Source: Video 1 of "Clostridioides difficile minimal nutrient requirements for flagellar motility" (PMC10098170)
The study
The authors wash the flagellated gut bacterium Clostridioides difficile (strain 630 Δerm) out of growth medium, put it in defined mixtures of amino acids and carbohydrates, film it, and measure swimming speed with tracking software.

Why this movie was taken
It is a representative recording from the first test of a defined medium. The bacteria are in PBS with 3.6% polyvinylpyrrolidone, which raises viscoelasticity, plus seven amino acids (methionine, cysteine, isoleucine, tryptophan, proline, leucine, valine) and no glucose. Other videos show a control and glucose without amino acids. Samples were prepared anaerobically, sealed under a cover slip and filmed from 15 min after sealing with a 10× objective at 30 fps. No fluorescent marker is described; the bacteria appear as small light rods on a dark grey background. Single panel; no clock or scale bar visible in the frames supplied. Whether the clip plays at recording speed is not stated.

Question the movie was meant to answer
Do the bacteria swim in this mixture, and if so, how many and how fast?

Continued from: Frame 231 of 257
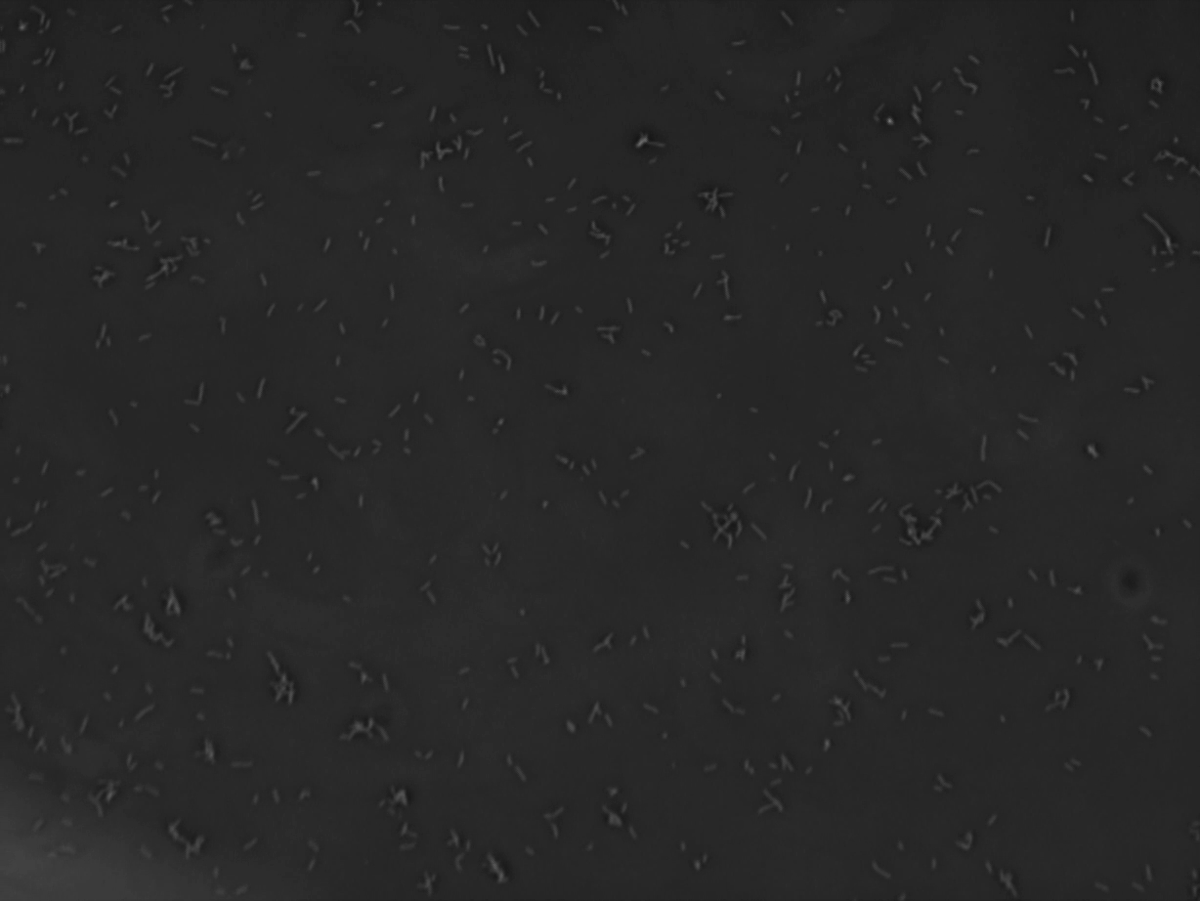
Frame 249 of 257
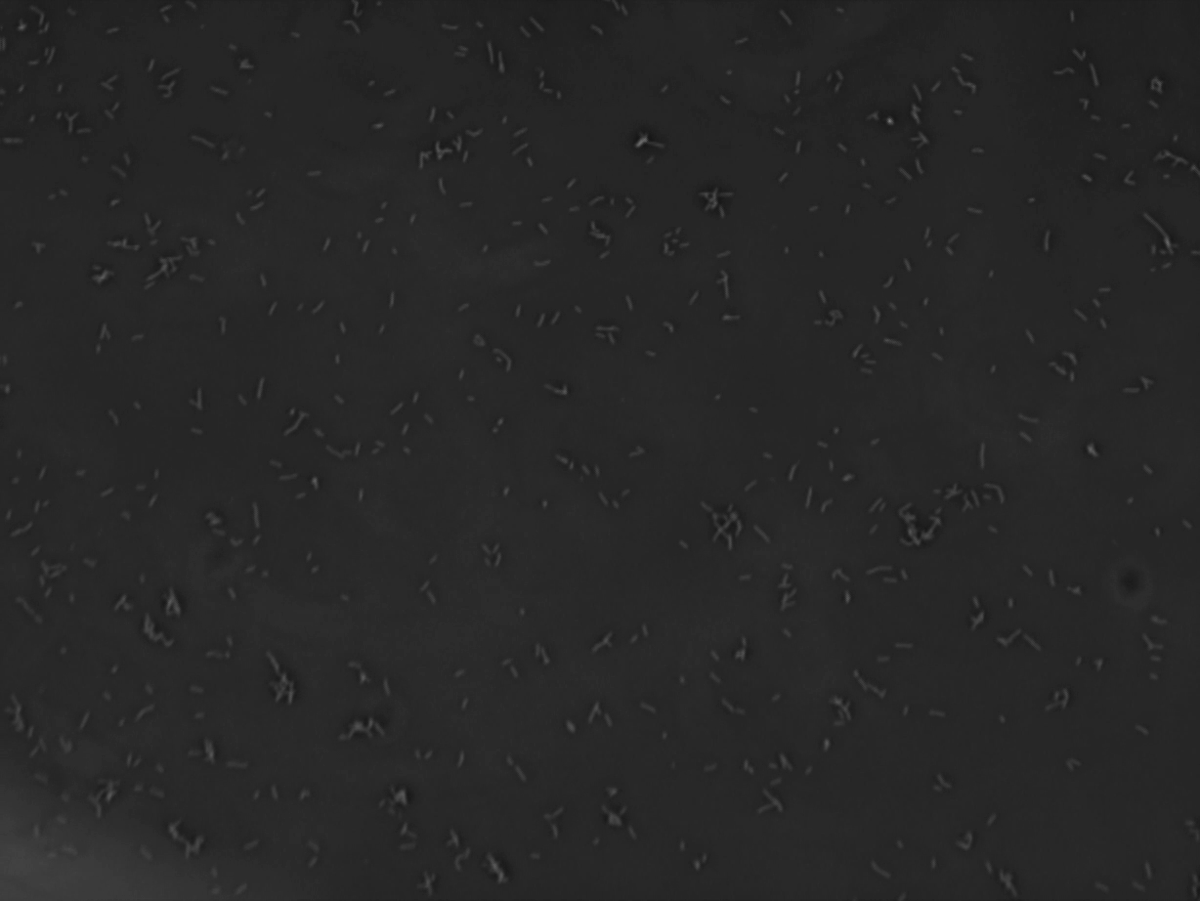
The free *C. difficile* rods keep swimming slowly, so their motors still appear to be supplied with ions, and one recent contact has lasted but changed shape. On the left, the level rod stays touching its upright neighbour and, during the interval, swings up, closing the L into a narrow V. The upright cell keeps advancing down its own axis by about a third of its length, so it may be dragging the touching end of the other rod along and so turning it; off-axis thrust or rotational diffusion could add to this. The narrow inverted V above them also persists, though neither contact has lasted long enough to show firm adhesion.

At far lower right, two nearly parallel rods tilt until their tips meet. The bent chain beside the large right-hand cluster is clear of the branches once more and turns clockwise with its bend unchanged. It now occupies nearly the same place and posture as about 180 frames earlier, roughly 6 s if playback is real-time, so it is swimming laps about one chain length across.

Compact clusters stay fixed, and many singles barely shift. With the clip nearly over, the movie supports slow, steady swimming by some free cells, but not yet amino acids as its fuel.

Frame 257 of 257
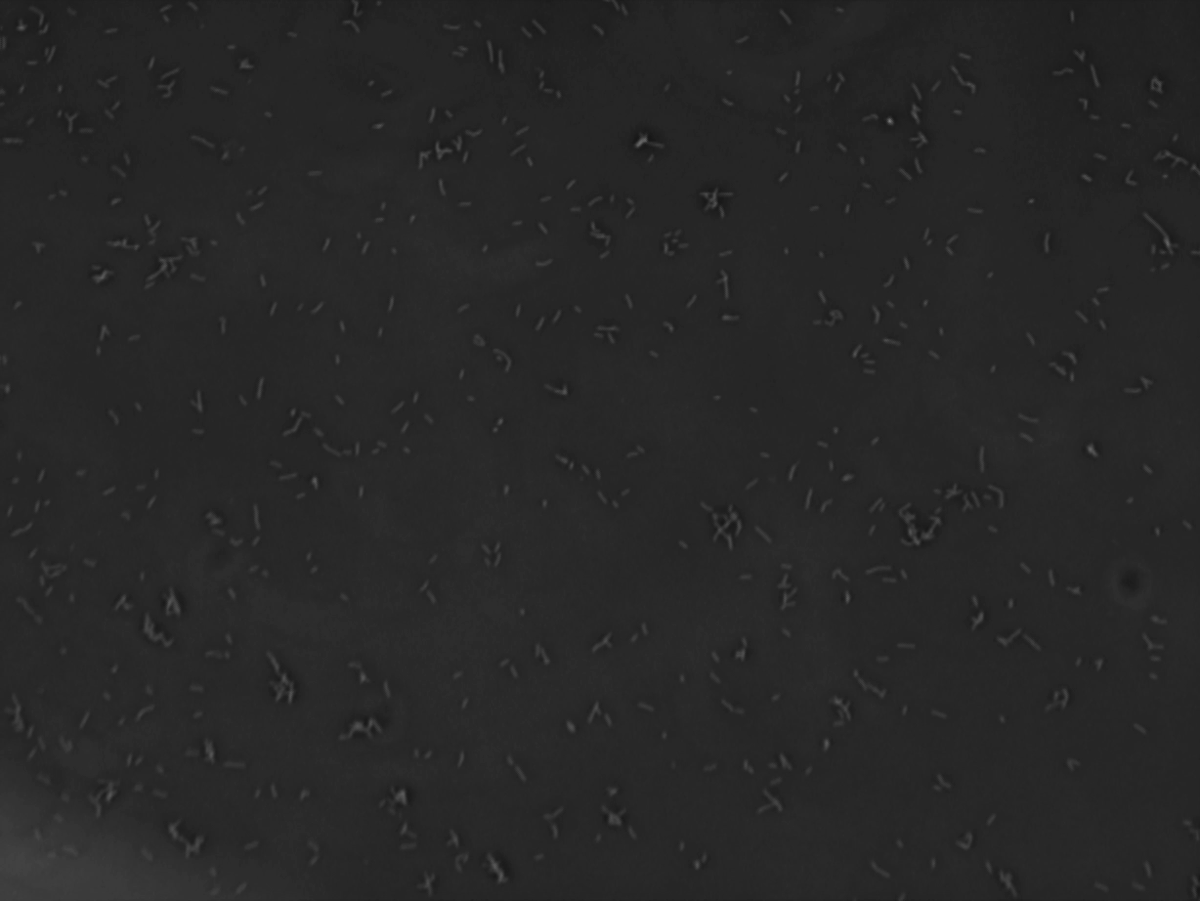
The free *C. difficile* rods show no clear change in behaviour over these last few frames. A few singles still edge forward by roughly a quarter of a body length or less on differing headings, about what the earlier pace predicts for so short an interval. This gives no sign that their motors are failing, but shifts this small cannot by themselves be told from thermal motion or drift.

The narrow V on the left stays closed, though too briefly to show firm adhesion. The bent chain beside the large right-hand cluster continues clockwise on its second lap, and compact clusters stay fixed.

Over the whole clip, a minority of free cells swim steadily while most cells, clustered or single, stay near where they began. About 9% of the single rods that can be followed end more than two body lengths from their start, and the farthest goes about ten. Their median speed, roughly 0.8 body lengths per second if playback is real-time, is the same late as early. Others run back and forth by a length or two, so net travel alone undercounts the active cells. Whether amino acids or stored reserves pay for the swimming still depends on the control.

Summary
*C. difficile* swims by turning flagella with motors driven by an ion gradient, so sustained swimming needs present energy. Here the possible fuels are the supplied amino acids or reserves carried over from growth. Over 257 frames (about 8.5 s if played at recording speed), most rods stayed near where they began, but a minority swam on differing headings. Of about 500 single rods that could be followed, some 9% ended more than two body lengths from their start and the farthest went about ten, on straight or smoothly curved paths aligned with the cell axis. Others ran back and forth by a length or two, often without turning round. Neighbours moving in opposite directions (frames 1–18, 36–52) and fixed clusters rule out a shared current for these cells.

Contacts formed and often parted (frames 116–194), while compact clusters stayed fixed. Neither recruitment of swimmers nor progressive slowing was evident.

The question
Yes, some bacteria swim in this mixture. At any moment about 7% of the tracked rods were moving faster than roughly three quarters of a body length per second. Those with sustained net travel had a median speed of about 0.8 body lengths per second, unchanged from start to end. If their length is the usual 4.3–5.7 µm (PMC8333305) and playback is real-time, that is very roughly 4 µm/s. The two companion recordings bracket this result: by the same measure, more than three quarters of rods move in one, and typically faster, while in the other fewer than 1% do. I cannot tell from the files which nutrient condition each shows.

This clip alone does not prove that amino acids pay for the swimming. Earlier work found this strain completely immotile in 3.6% PVP in buffer without nutrients, and mostly motile at similar PVP with some rich medium (PMC8333305). Against that, a swimming minority suggests that the amino acids give partial support, probably more than reserves alone would.

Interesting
First, a bent chain beside the large right-hand cluster swims in circles. It leaves the cluster (frame 52), turns clockwise with its bend unchanged (frames 68–129), passes back through the branches (frames 145–194) and leaves again (frames 231–257), one lap in about 180 frames. I am confident of the path, and fairly sure that a rigid bend in a self-propelled body sets it. Unseparated cells can therefore swim together, and contact with a cluster need not capture them. Lap size compared with bend angle across many chains would test this.

Second, some rods reverse along their own axis, such as the mover in the crossed pair on the left (frames 100–145). This matches the back-and-forth runs reported in PVP (PMC8333305) and raises the question of how flagella spread over the body switch together. I am fairly sure of the reversals, unsure of the motor events. Labelled flagella would show them.

Third, swimmers and idle cells lie side by side in the same fluid. Length does not explain this: one long rod right of centre swims about four of its own lengths, but most strong swimmers are of ordinary length. Cells may differ in flagella, ion gradient or attachment to the glass. Flagellar and membrane-potential stains with tracking would separate these.

